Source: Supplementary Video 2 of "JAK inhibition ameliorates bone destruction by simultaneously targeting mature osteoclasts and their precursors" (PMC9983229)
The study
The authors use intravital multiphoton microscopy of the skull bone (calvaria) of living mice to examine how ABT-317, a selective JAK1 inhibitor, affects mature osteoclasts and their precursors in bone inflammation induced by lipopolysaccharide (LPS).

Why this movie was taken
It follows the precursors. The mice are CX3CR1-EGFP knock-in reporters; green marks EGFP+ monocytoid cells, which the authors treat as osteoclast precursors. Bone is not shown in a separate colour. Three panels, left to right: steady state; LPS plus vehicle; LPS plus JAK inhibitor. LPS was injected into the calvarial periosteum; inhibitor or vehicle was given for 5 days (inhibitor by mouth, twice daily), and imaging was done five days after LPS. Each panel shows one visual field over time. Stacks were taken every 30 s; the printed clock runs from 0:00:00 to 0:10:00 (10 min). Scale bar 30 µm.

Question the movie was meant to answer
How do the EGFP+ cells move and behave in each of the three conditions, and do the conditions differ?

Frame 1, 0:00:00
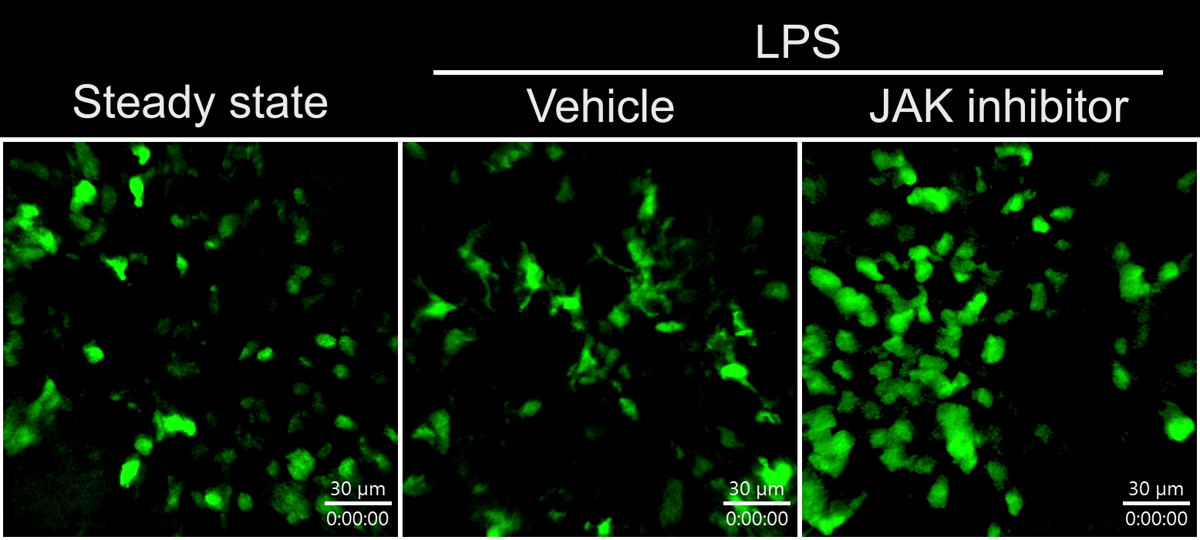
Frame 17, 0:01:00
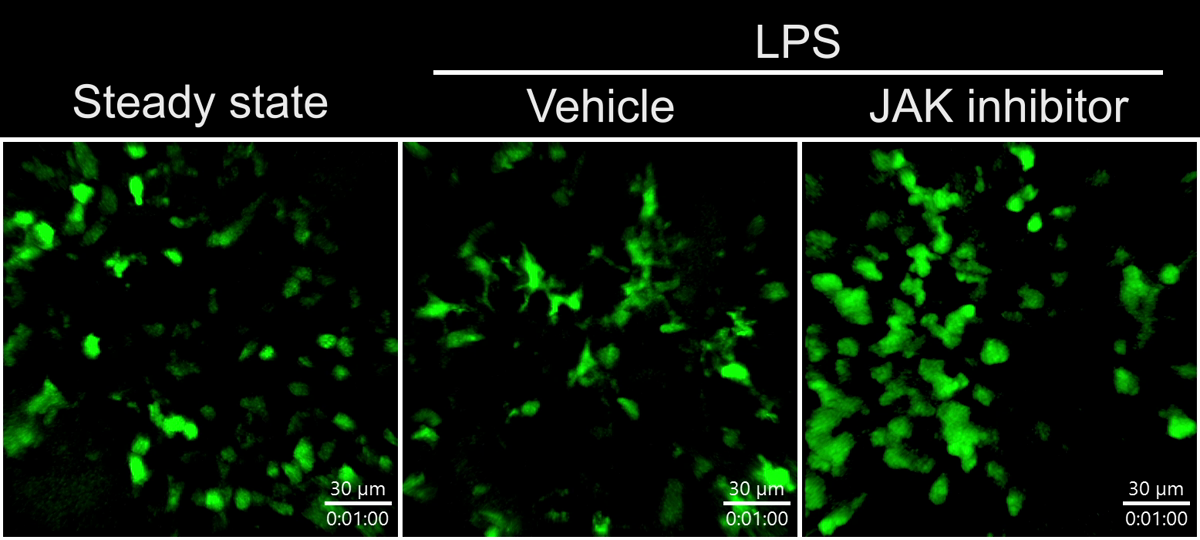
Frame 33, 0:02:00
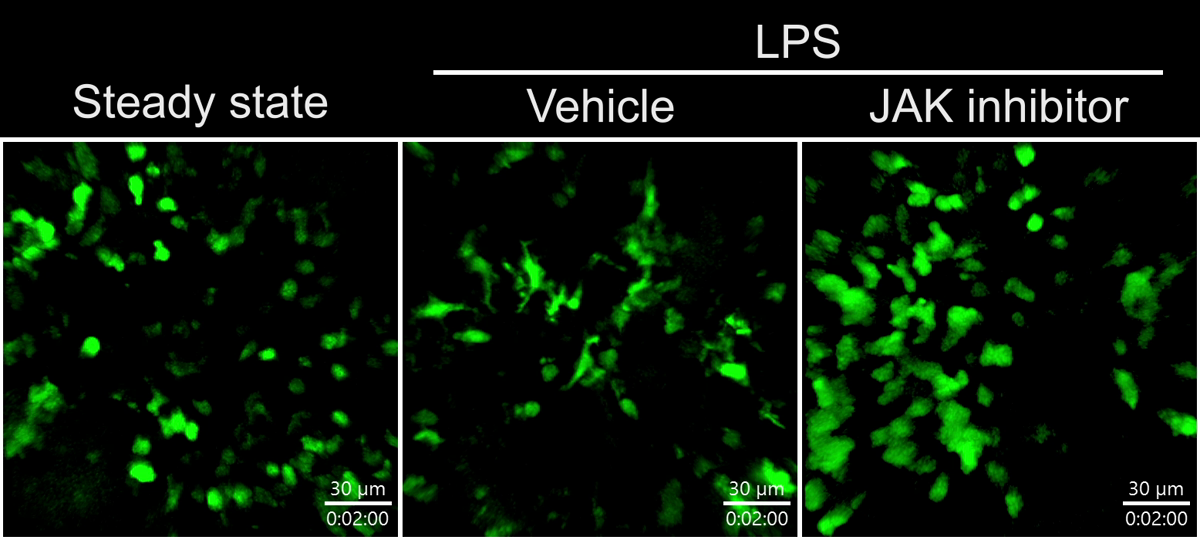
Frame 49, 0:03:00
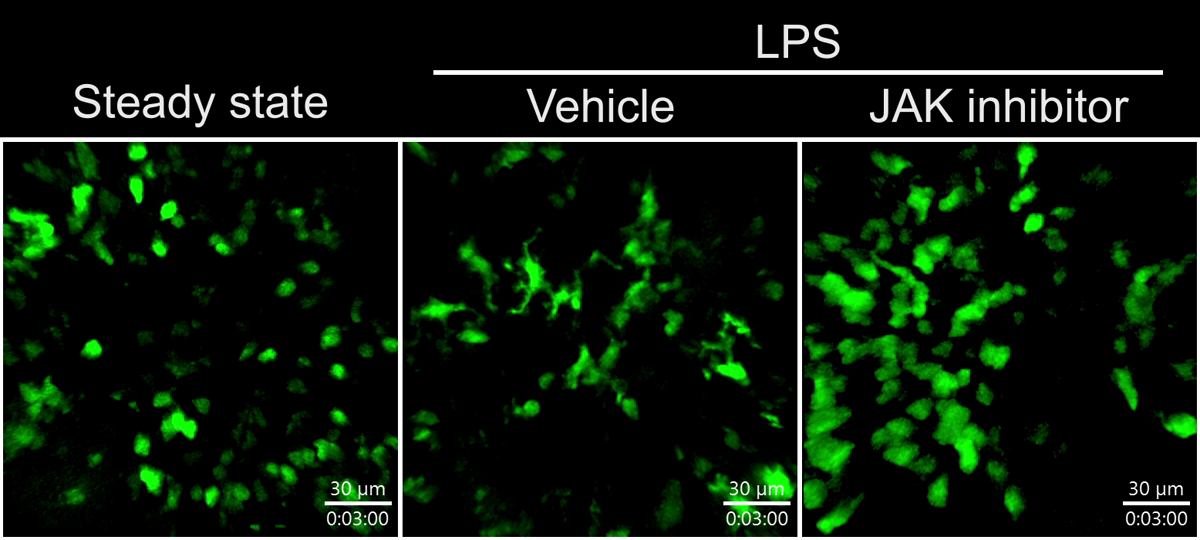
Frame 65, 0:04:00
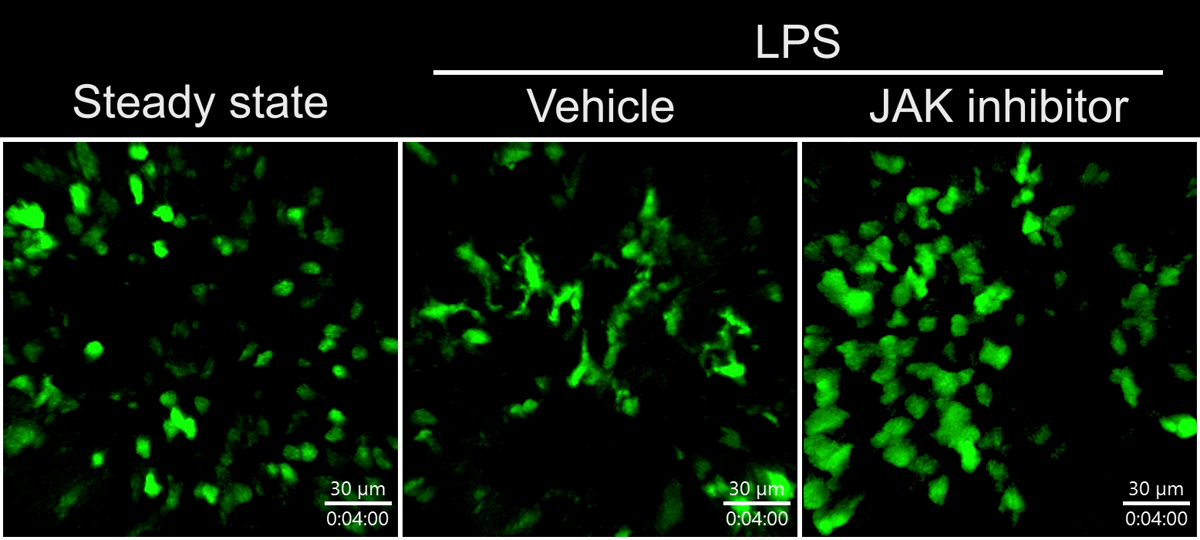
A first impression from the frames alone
Precursors hold their layout best in the untreated inflamed field, and the inhibitor field moves more like rest. Inflammation might be expected to mobilize precursors, yet in the LPS plus vehicle field branched cells keep their bodies in place and rework only their arms. Cells at rest and with inhibitor relocate and exchange neighbours. The summary's measurements agree: first-to-last correlation is 0.72 with vehicle, 0.54 with inhibitor and 0.41 at rest, and 5-min mean squared displacement is about 7, 15 and 17 µm². Inference: JAK1-dependent cytokines may promote an adhesive, anchored state, so blocking them would release cells rather than freeze them. One inhibitor field, different crowding and a different cell mix could also explain this.

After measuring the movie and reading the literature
Inflamed precursors move less; JAK inhibitor restores movement
In these movie fields of inflamed mouse skull the precursors of bone-eating cells move less than at rest, and more again with a JAK inhibitor, which is what the source paper already measured and published.

First, what is missing: bone is not displayed in this movie, so adhesion of these cells cannot be tested; there is one inhibitor and one rest field; and the difference does not reliably survive matching for both cell shape and crowding (3 of 6 settings for this vehicle field, 1 of 6 for the second, against inhibitor).

Monocyte-like cells that can become osteoclasts move about in skull marrow. The first reader saw that the LPS plus vehicle field keeps its layout best while the inhibitor field rearranges more, like rest, and proposed that JAK1-dependent signals anchor the cells.

The observation is real in these fields. The movie has 21 unique stacks. First-to-last correlation is 0.62 in vehicle, 0.54 with inhibitor and 0.36 at rest, with drift of about 1 µm or less. At a mid setting, 23 of 34 vehicle tracks have a 5-min squared displacement below 4 µm², against 12 of 46 with inhibitor and 12 of 44 at rest; the order holds over six settings. Vehicle and inhibitor differ at p<0.05 in 4 of 6 settings, per track. The separate vehicle field in Video 3 is similarly still (14 of 27). Its CCR1-antagonist field is no less still (33 of 61), against the paper's pooled result. Tracks are fragmentary and means depend on the linking gate. Branched cells look fixed by eye, but tracking does not show them stiller than compact ones.

The anchoring interpretation is plausible and is the paper's own, at group level. The text says precursor velocity is lower under LPS than at steady state and higher with inhibitor than vehicle, citing this video, and that precursors adhere tightly to the endosteum in inflammation. Fig 2B plots velocity from five mice per group. Fig S2 plots bone adhesion area, rising with LPS and falling with inhibitor. Ccr1 falls with inhibitor, and a CCR1 antagonist raises speed and reduces adhesion. The authors describe this as blocking migration to the bone surface, which is compatible with "release rather than freeze".

Untested: whether adhesion slows each cell, whether the drug acts in the precursors or by calming inflammation, and how far a changed cell mix contributes, which the authors concede. Nearest other results: CTLA-4 Ig raised precursor mobility (as cited), and active vitamin D raised precursor motility (PMC6443987).

Verdict: a correct rediscovery of the paper's own result. Interest is low.

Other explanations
Changed cell mix: ~45% as a contributor. For: branched cells are prominent in vehicle and scarce in JAKi and steady state; the authors concede the inhibitor may change the population. Against as sole cause: compact objects alone still differ, vehicle vs JAKi p=0.010-0.059 and vs steady state 0.013-0.048; but for the second vehicle field p=0.012-0.126 and 0.009-0.133.
Density or field choice: ~25% as main cause in this movie. For: JAKi covers 24% of the field against 12%; within JAKi crowded tracks score higher MSD (rho 0.04-0.41); shape-and-density matched p values are 0.007-0.395 (vehicle) and 0.008-0.853 (second vehicle) vs JAKi, on only 5-17 vehicle tracks. Against: steady state has near-vehicle coverage (13-15%), rho near 0, and moves like JAKi; Fig 2B pools 5 mice per group.
Tracking error or drift: ~10%. Swaps inflate means; the medians and the tracking-free correlation keep vehicle stillest.
General relief of inflammation rather than a JAK1-dependent anchor within precursors: ~50%, not excluded (5 days systemic drug). Fig S4 shows a direct effect on STAT phosphorylation and Ccr1 in RAW 264.7 cells, not on anchoring.

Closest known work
PMC9983229 (source; opened): same phenomenon, movie and direction, with adhesion data; differs only in metric (velocity) and in not splitting by shape. It cites the group's earlier finding that CTLA-4 Ig increased precursor mobility and suppressed inflammatory bone destruction (its ref 13; known only as cited, original not found by search). PMC6443987 (opened by keyword): active vitamin D increased motility of precursor macrophages in marrow and suppressed resorption; same direction, different drug and mechanism (S1PR2). PMC9024112 (opened by keyword): synovial imaging review, nothing on this in passages read. PMC7417741, PMC9161570, PMC10507845: search listing only. What is left as new: nothing secure; the shape split is suggestive only.

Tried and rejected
Repeated frames: handled with 21 unique time points. Scale bar: raises vehicle correlation 0.62 to 0.68, order kept. Drift, brightness, saturation: too small. Feature size: equal in vehicle and JAKi. Gate and threshold: six settings, means unstable, medians stable. Branched cells as the quantitatively still ones: came out against. Shape-and-density matching: does not reliably keep the difference. CCR1 antagonist as a positive control for speeding up: not seen in medians or in fraction still.

